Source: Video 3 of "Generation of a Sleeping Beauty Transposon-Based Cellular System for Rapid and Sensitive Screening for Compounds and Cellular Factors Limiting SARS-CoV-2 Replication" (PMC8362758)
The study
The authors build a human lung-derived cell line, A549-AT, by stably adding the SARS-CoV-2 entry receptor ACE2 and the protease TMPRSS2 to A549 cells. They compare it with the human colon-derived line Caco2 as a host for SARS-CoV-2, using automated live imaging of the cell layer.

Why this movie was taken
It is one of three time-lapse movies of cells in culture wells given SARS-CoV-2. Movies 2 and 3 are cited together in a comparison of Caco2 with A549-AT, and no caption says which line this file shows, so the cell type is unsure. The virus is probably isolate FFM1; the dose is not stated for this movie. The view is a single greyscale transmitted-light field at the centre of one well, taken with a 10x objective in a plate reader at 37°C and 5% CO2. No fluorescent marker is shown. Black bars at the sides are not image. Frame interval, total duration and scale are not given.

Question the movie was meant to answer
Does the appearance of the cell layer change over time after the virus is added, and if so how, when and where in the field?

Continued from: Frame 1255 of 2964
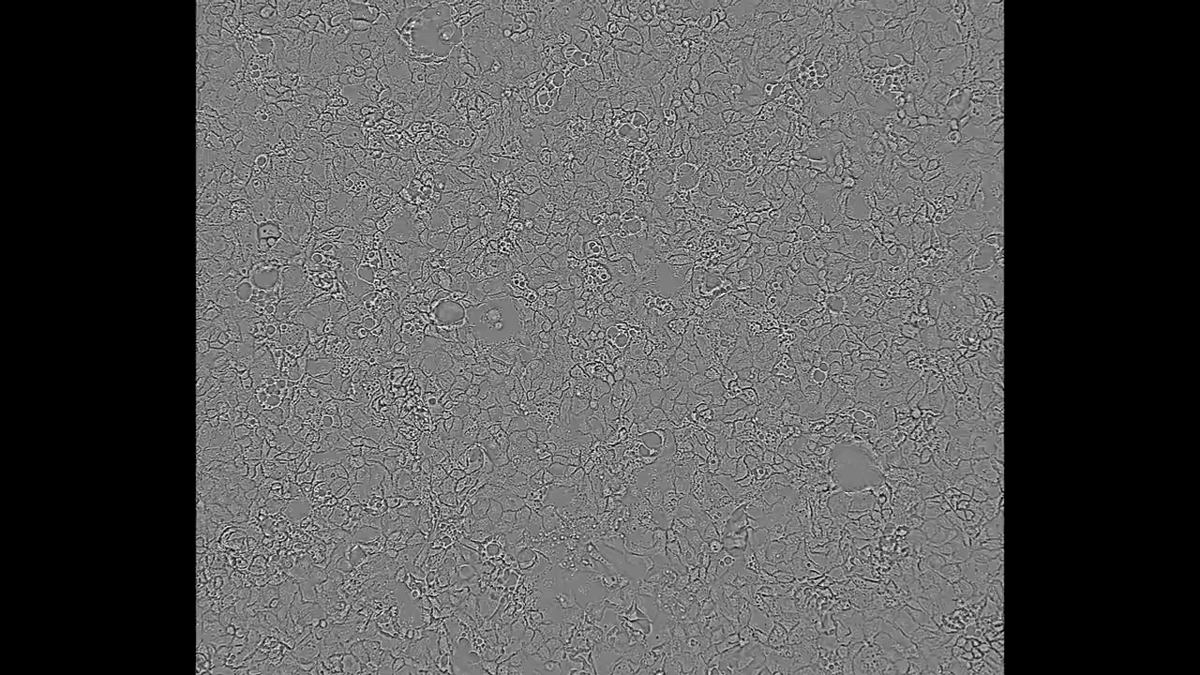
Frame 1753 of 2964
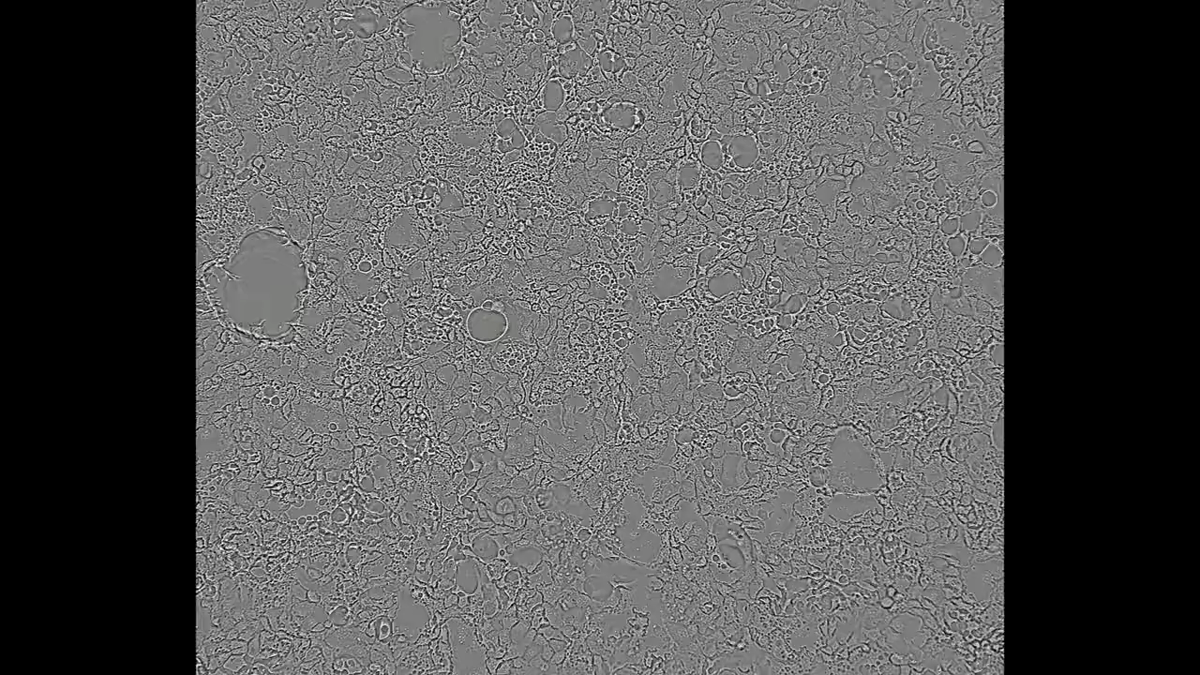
The sheet now combines widespread vacuolation with its largest fluid space so far, though most cells still hold together. Near one edge, where small rings stood, a broad smooth cavity with a second compartment against it has appeared. The cavity enlarges about threefold between frames 1480 and 1750 and the boundary with its neighbour fades near frame 1640, until they form one space many cells across. Thin strands reach inward from its crowded rim. They could be retraction fibres left by cells pulling back from a tear, or folds in a fluid-filled dome. The rimmed cavity at the upper border also widens, so this growth is not confined to one weak spot.

In the smooth patch above the ridged cluster, small rings enlarge and apparently coalesce into one large vacuole while the neighbouring compartment disappears. So at least some bodies I thought might be nuclei or shed cells were probably vacuoles, though a giant or fused cell could still contain them.

Foam-like clusters and rounded pockets multiply elsewhere. Infection-related membrane or ion stress is plausible, but ageing remains an alternative, and neither opening spreads as a sheet-wide front.

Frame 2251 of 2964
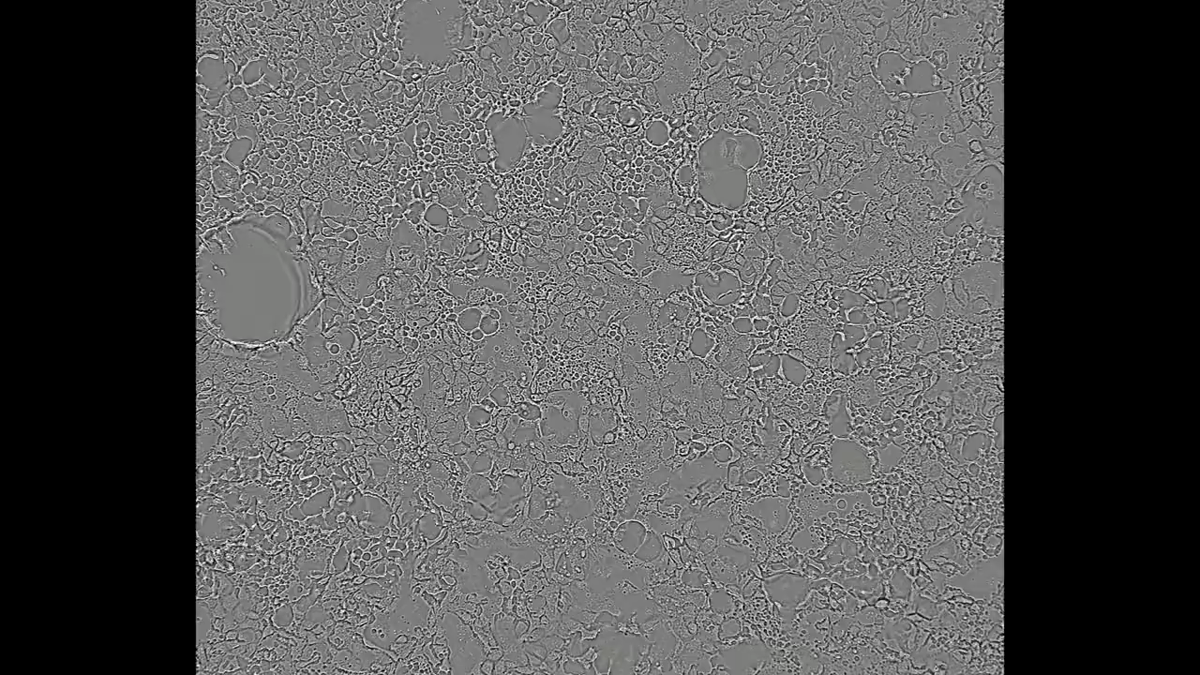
The sheet is becoming foamier, and its largest cavity grows and then stalls without setting off general detachment. Dense clusters of small clear compartments now fill much of the upper layer, probably as endosomal or other organelle vacuoles swell faster than cells can recycle their membrane and expel water. Larger spaces form among them: a broad lobed cavity replaces the paired rings in the upper middle, probably by joining and filling, and another opens nearby.

The big cavity near the edge gains about two thirds in area and rounds up, drawing neighbouring cells into a taut, thickened rim, until about frame 2120. It then levels off and its smooth area slips back slightly as curved bands appear just inside the rim. A dome whose wall is beginning to sag would look like this, and so would a torn sheet edge lifting and curling. The cavity at the upper border persists as well.

The large vacuole above the ridged cluster is replaced by two, then three pressed-together compartments, so its earlier apparent coalescence was not lasting. Infection-related stress remains plausible, but without an uninfected comparison here, ageing fits too.

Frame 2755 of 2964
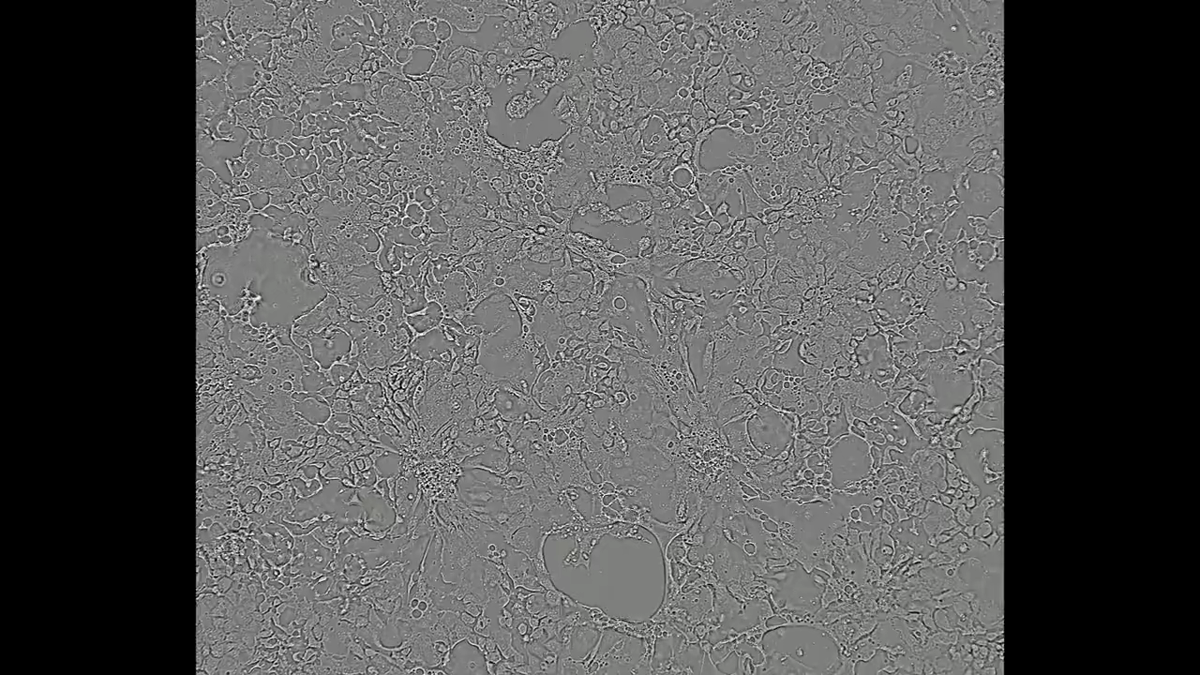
The sheet is losing its stability: fluid spaces now collapse or tear, and neighbouring cells are pulled out of shape. The two largest cavities fail close together. The one at the upper border shrinks steadily from about frame 2270 and is nearly gone by 2400; the one near the edge collapses within about ten frames near 2330, when cell-textured sheet lies across much of its site, then reopens as a flatter, irregular patch. Cells could hardly refill it so fast, so this favours draining domes, the second over a sheet that then tore. A third broad cavity keeps its size, so the failure is not shared by all.

Low in the layer, where smooth patches had stood, a rounded cavity takes shape and widens several-fold, later with strands inside. In the upper middle, the lobed cavity shrinks away, then a sharp-edged gap holding a granular clump opens at the same site. Nearby, a broad smooth cavity grows until about frame 2700, then gives way to stretched cells and smaller gaps with granular material, probably dead or detached cells.

Foam recedes across much of the upper layer; one whole-field step near 2590, probably a recording gap, makes part of this look sudden. Lower down, elongated cells radiate from two granular hubs, probably because contracting or dying clusters pull on attached neighbours; collapsing syncytia are possible. Cytopathic damage is now more plausible, but it remains patchy, and ageing is not excluded.

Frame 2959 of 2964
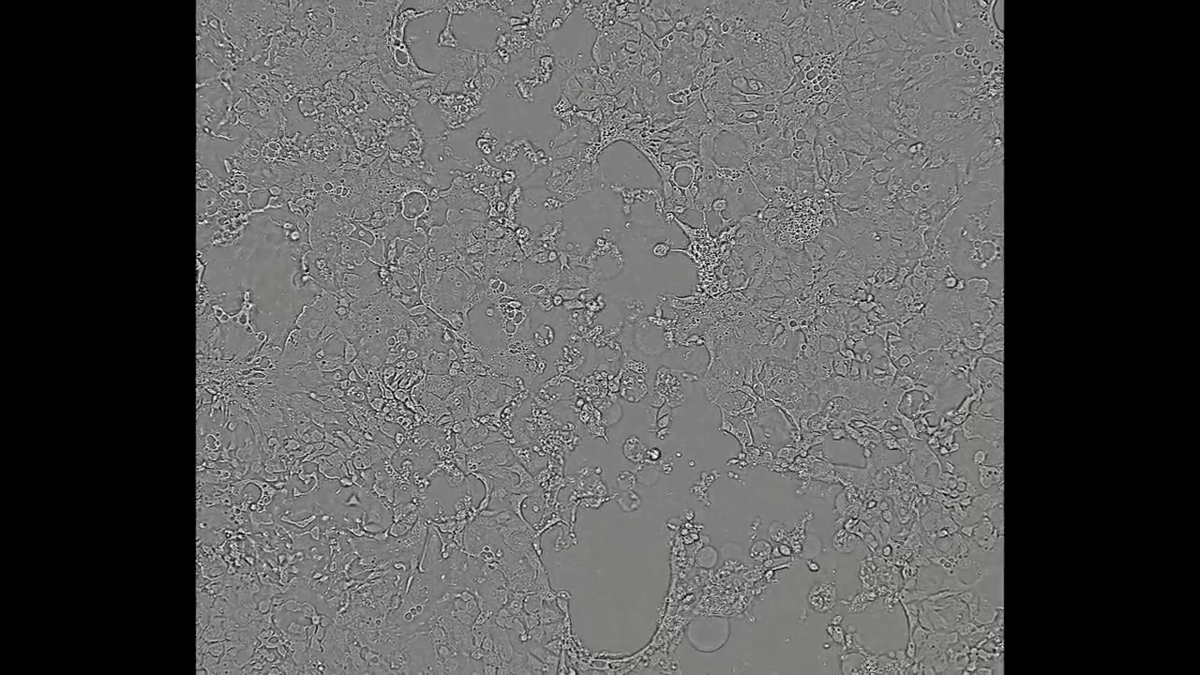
The sheet now fails mechanically through its middle, the clearest cytopathic-looking damage so far; cell-free or smooth area about doubles, from roughly 10% to 20% of the field. Gaps in the upper middle and the large low cavity are already widening when, near frame 2780, a tear opens at one granular hub, supporting my suggestion that contracting or dying clusters were straining their neighbours. The tear enlarges more than tenfold in about 40 frames, drawing foamy cells into a taut cord against the low cavity. That cord breaks near 2835, joining the spaces, and by about 2940 more bridges have given way to another opening near the lower edge. Each break probably shifts load onto the remaining contacts, so the damage propagates.

Surviving cells recoil into thick rims and shrinking granular islands. Stranded vacuole-packed round bodies and pale, smooth balloons remain in the gaps; these probably include dying cells whose membranes have swollen as ion control failed, and some could be collapsed syncytia. Gaps higher in the layer also extend and connect, while much of the flanking sheet stays attached.

Late infection fits well, but without an uninfected control, ageing and tension-driven peeling remain possible.

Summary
An epithelial sheet stays intact while its cell contacts carry tension and its cells handle ions and water. Spike, ACE2 and TMPRSS2 can drive entry and cell fusion, as known from other work, but infection is unmarked here. Through about frame 673, the nearly confluent layer stays attached and crowds, while scattered fluid compartments, probably vacuoles, domes or both, fill, press on each other and drain. By frame 1255, foam-like vacuole clusters are common, and by frame 1753 they are widespread beside a cavity many cells across. Foam thickens by frame 2251, while that cavity stops growing near 2120. Between about 2270 and 2400 it and a second large cavity deflate. By 2755, foam recedes in the upper layer, gaps open, and cells stretch around granular hubs. By frame 2959, tears have joined through the middle, leaving thick recoiled rims, granular islands, vacuole-packed round bodies and smooth balloons; bare or smooth area doubles to about a fifth of the field. Much of the flanking sheet remains. Whole-field steps near frames 1910 and 2590 are probably recording gaps and account for some of the sudden shifts in the kymograph. Failure of ion control, then of mechanical support, is the probable sequence.

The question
Partly. The layer's appearance clearly changes: scattered compartments that come and go (frames 1 to 673), widespread vacuolation (by 1255, strong by 1753 and 2251), then collapse of large cavities (near 2330) and patchy gaps (by 2755), and connected tearing through the middle (2780 to 2959). Vacuolation arises at many sites with no single focus or advancing front; the worst cell loss is central and low, with attached cells on both flanks. The late damage looks cytopathic and fits infection, but the movie cannot assign it to the virus: no uninfected well, infection marker or death marker is shown. The paper's other two movies are no substitute, because both lose much of their sheet, and at much lower frame numbers. There, cells gather into broad granular masses or networks with bare ground between them, whereas this layer forms foam and rounded cavities and tears late. That contrast leans toward this file being the Caco2 well, without proving it. Reports on infected Caco2 disagree: one study saw no cytopathic effect over seven days and cites another that saw it at 24 hours (PMC9031642). Syncytia are unproven. Without a frame interval, hours after infection cannot be given.

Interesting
1. Large compartments fill, drain and push on shared walls long before the sheet fails, and the two largest deflate within about 130 frames of each other while a third persists. They could be domes, which fluid pumped beneath a sheet raises in many transporting epithelia (PMC10690596), so domes alone do not name the cell line. Moderate confidence in fluid turnover, lower in domes. Test with confocal sections, extracellular dextran and ion-transport inhibitors, in infected and mock wells.

2. Foam builds up well before the tearing, then recedes in the upper layer before the final failure. Swollen endosomes or ER may be an early stress sign; in Caco2 infected with another virus, tick-borne encephalitis virus, rough ER dilates as vacuoles form (PMC4018392). Its loss may reflect vacuole bursting or emptying. High confidence in the order, low in the cause. Test with endosome, lysosome and ER markers, viral nucleocapsid or double-stranded RNA staining, and an antiviral.

3. A tear opens at a granular hub that cells had already stretched toward, joins a cavity within about 55 frames, and bridges then break in turn. Contracting, dying or fused cells may start mechanical failure that uninfected neighbours could suffer too. Moderate confidence. Test with nuclear, viral and death reporters, and with myosin inhibition, which should slow tearing.

